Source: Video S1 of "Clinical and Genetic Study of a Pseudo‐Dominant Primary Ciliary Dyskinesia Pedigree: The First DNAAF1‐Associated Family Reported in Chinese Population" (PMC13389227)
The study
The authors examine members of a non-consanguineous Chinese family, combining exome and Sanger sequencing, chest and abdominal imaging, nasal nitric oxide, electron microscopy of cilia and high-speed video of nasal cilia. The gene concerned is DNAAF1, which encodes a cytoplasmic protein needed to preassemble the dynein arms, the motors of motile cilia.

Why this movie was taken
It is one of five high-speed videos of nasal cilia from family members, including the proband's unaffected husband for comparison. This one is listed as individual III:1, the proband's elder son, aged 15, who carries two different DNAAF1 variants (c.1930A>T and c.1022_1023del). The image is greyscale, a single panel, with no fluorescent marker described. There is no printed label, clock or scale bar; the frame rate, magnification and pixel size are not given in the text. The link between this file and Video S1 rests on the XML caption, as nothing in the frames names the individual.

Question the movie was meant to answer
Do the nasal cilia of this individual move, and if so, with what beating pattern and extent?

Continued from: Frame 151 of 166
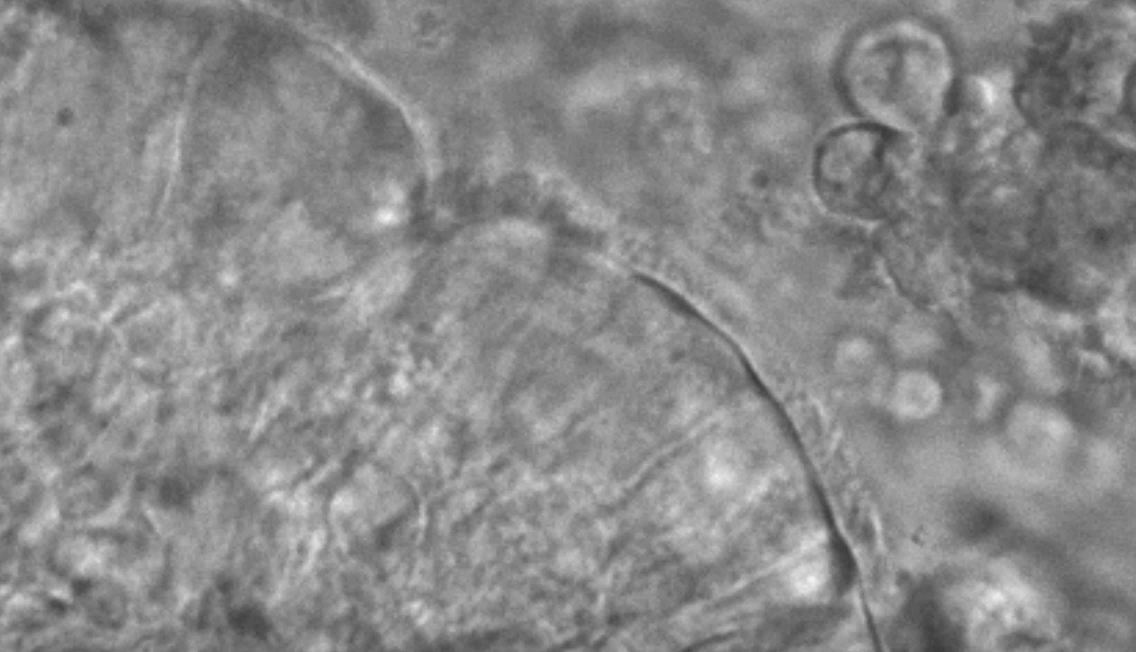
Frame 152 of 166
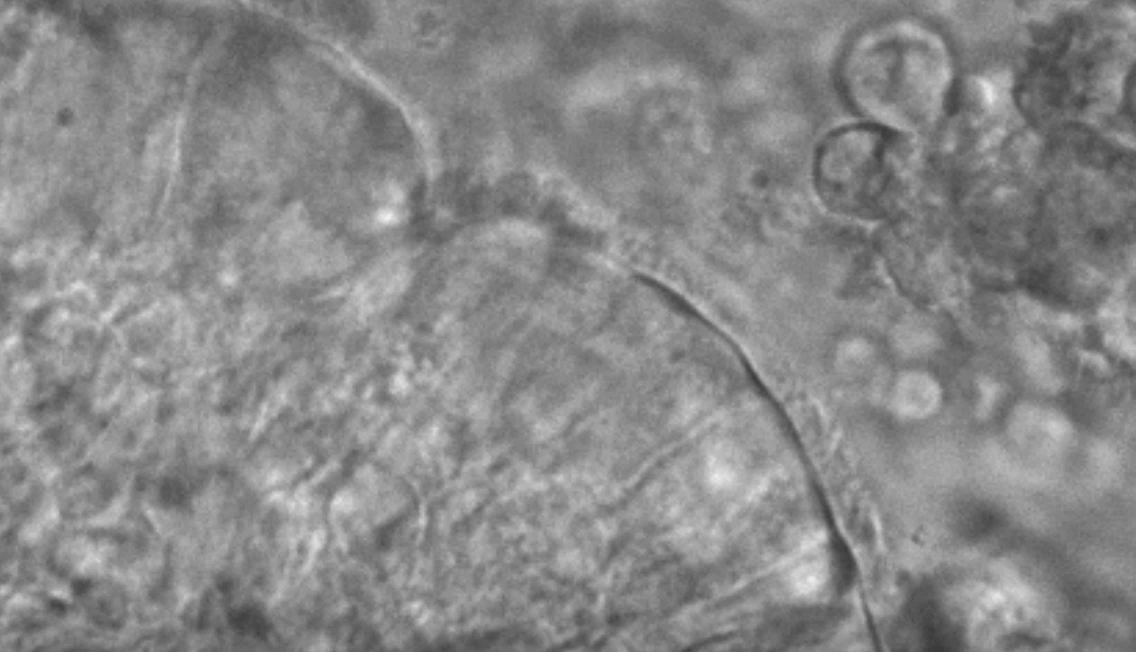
This step gives no new view of the cilia: the epithelium and fluid are the same held picture as in frame 151, apart from the display shading spreading along the lower edge. The hooked strands and the two-lobed particle look unchanged because the image is repeated, so the step cannot count toward stillness.

Held frames cannot rule out the brief rest some cilia take between strokes; the fresh frames before them can. If this file plays at the same rate as the husband's, its 148 fresh frames would span about 27 of his commonest beats, far too long for such a pause unless the beat is very slow. Axonemes without enough assembled dynein arms would probably rest in one posture like this, but so would cilia stopped by sampling.

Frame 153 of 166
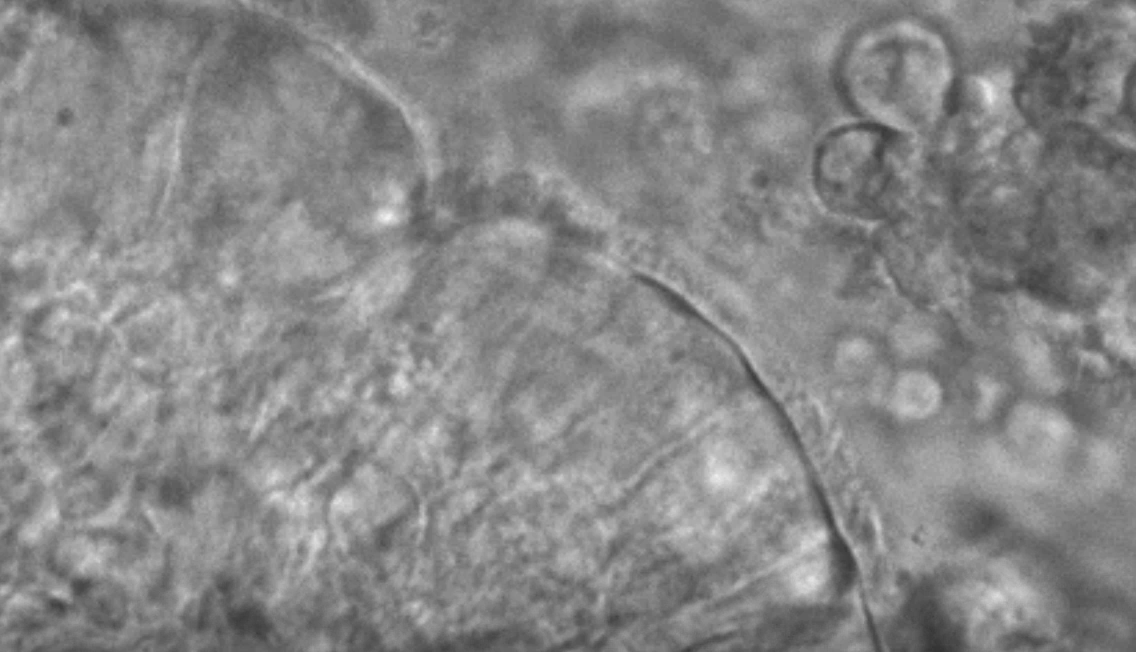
The cilia cannot be tested over this step, because the same picture is still being held and only the display shading along the lower edge changes. The curved strands keep their bend and spacing for that reason, not as fresh evidence of immotility.

The held picture does allow a careful look at the anatomy. The clearest strands lie just outside the apical membrane, across a narrow gap, and their bases are not resolved. They are probably cilia, perhaps small clumps lying at a slant, but some could be mucus threads, which would be still whatever the dynein was doing. The finding from the fresh frames is therefore best stated as no detectable beating along this border. Too little assembled dynein remains the likely cause given the genotype, while cilia lost or stopped during sampling remain possible.

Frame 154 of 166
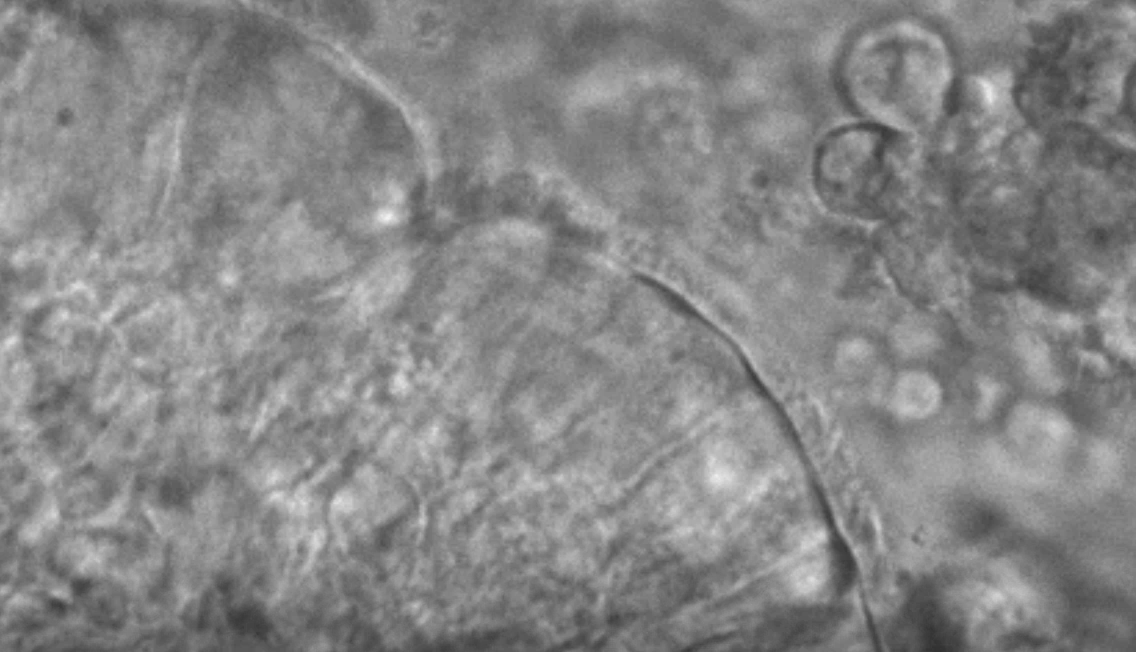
The probable cilia on the lower flank are again shown in the same held picture, so this step neither extends nor weakens the finding of no detectable beating in the earlier frames.

What that finding means for the motors still needs electron microscopy. In one other family with truncating DNAAF1 variants and completely static nasal cilia, outer arms were missing from 84–100% of ciliary cross-sections but inner arms from only 21–30%, while two patients in another family lacked both (PMC5886296). So if DNAAF1 is the cause here, the stillness fits too little working dynein, but it does not show which arms are absent. Cilia stopped by sampling would look the same.

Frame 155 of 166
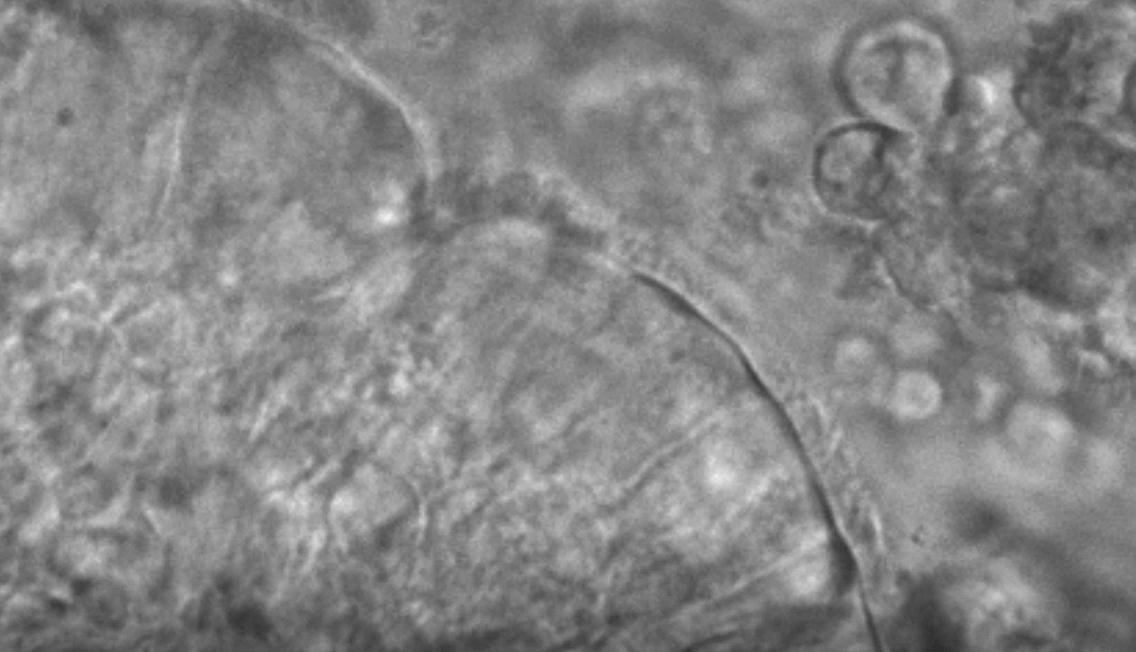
The probable cilia on the lower flank are still the same held picture, so their unchanged bend and gap from the apical membrane carry no new information about beating.

The link from the earlier stillness to the genotype depends on which copies of DNAAF1 carry the two variants. DNAAF1-related PCD is recessive: if both variants were on one copy, the other could still supply enough protein to preassemble dynein arms. Parental genotypes would settle this, not motility. If they are on opposite copies and both damaging, too little working dynein remains the likely cause, though cilia stopped by sampling would look the same.

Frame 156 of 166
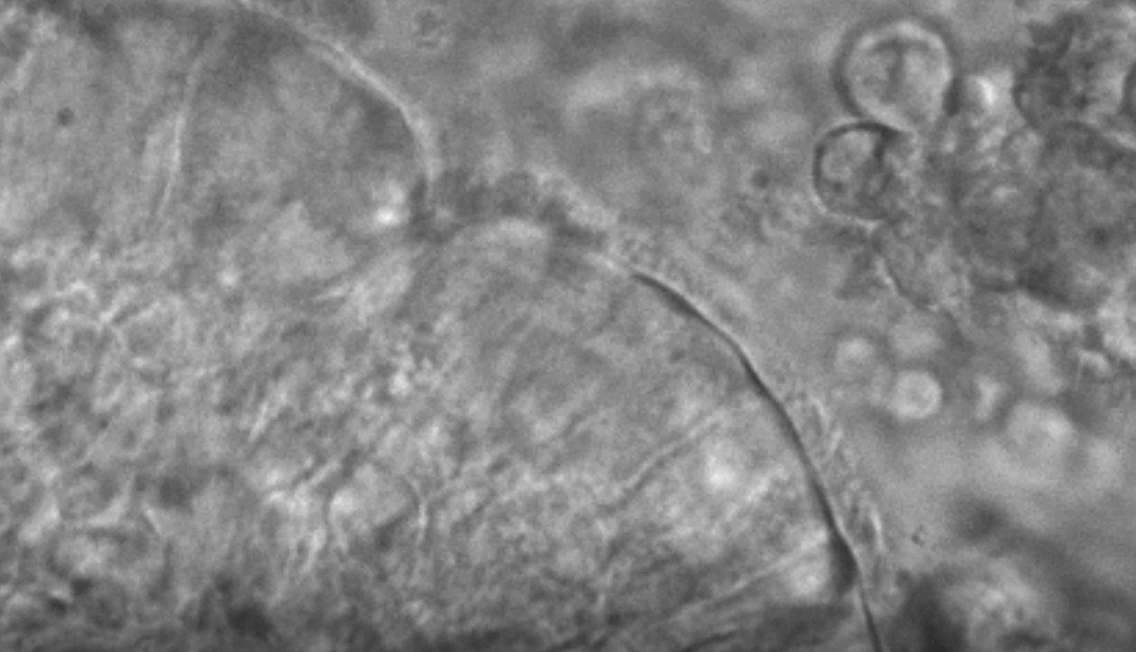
The probable cilia on the lower flank are not newly sampled here either: the picture of the tissue is held, and only the display shading changes. The evidence for no detectable stroke ends with frame 148.

The positions of the variants show what that stillness can and cannot tell us. By coding position, c.1930A>T alters the first base of codon 644 in a protein of 725 residues, well beyond the leucine-rich repeats near its start (PMC13138933). Depending on the original codon, such a change either swaps one amino acid or creates a late stop, so that allele might still make a long, partly working DNAAF1 unless its message or protein is unstable. If these strands are cilia and the sample is healthy, their lack of beating suggests that any such protein does not assemble enough working dynein. Protein level or a rescue experiment would test that directly; motility cannot, and cilia stopped by sampling would look the same.

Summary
In healthy nasal epithelium, dynein arms use ATP to slide microtubule doublets, bending each cilium in a fast stroke that moves mucus. DNAAF1 helps assemble those motors in the cytoplasm before they enter the cilium. With no clock or known frame rate, times here are frame numbers.

From frame 1, the epithelium shows a convex apical border. Probable cilia lie just beyond its lower flank, while other stretches look bare or blurred. Through frame 148 these strands kept their bend and their gap from the membrane, with no rhythmic movement. Shed cells kept their places. The two-lobed particle beyond the strands trembled by about a tenth of its length without being carried along, faint shading beside it changed slowly, and granules in one shed cell shifted. So small non-ciliary motion was recorded, but no ciliary work. From frame 149 the same picture is held, with display shading spreading over the lower edge; those frames, including 151–156, add no evidence. Too little assembled dynein would explain the stillness given the genotype, but the movie does not show that cause.

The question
The movie answers partly. It shows no detectable beating, so there is no pattern, frequency or amplitude to describe. In the companion recordings, the husband's cilia mostly repeat their stroke every five to six frames and sway the whole strip, and weak rhythmic movement is detectable in patches of the fringe of two relatives, II:2 and II:3. Nothing comparable appears here, although at the same playback rate 148 frames would span about 27 of the husband's commonest beats. A regular sway shared by the strands, even of about one-thirtieth of the fringe's height, would have stood out. The extent is less certain, because only a short stretch has resolvable strands, their bases are not visible, and some could be mucus. Very slow movement, or movement of a few cilia out of focus, is not excluded. The husband's beating makes a general handling fault less likely if samples were treated alike, but not damage to this strip. Nor can the movie show that the DNAAF1 variants caused the stillness. Repeat sampling and electron microscopy would help.

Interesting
1. The strands hold curved shapes. If they are cilia, they may be passive axonemes without enough dynein, or axonemes locked in rigor by ATP loss. I favour the first, with low confidence. Adding ATP to permeabilised cilia, and bending living ones with gentle flow, could separate the two.

2. Part of the apical membrane has few or no resolvable cilia, though faint blurred bands lie outside some of it. This could mean cilia lost in sampling or inflammation, non-ciliated cells, or cilia out of focus. I am moderately sure of the appearance, not of true loss. Focus stacks and acetylated tubulin staining would test it; regrowth in air–liquid interface culture would separate acquired loss from a defect of the cells.

3. Particles near the border behave differently: one beyond the crown shows no jitter, while the two-lobed one beyond the lower strands trembles in place. Mucus may hold the first more firmly, or it may be stuck to a surface. Bleb-like bodies at the crown may reflect sampling stress. Confidence is low. Tracer beads at a known frame rate, a mucin stain and a viability dye would help.

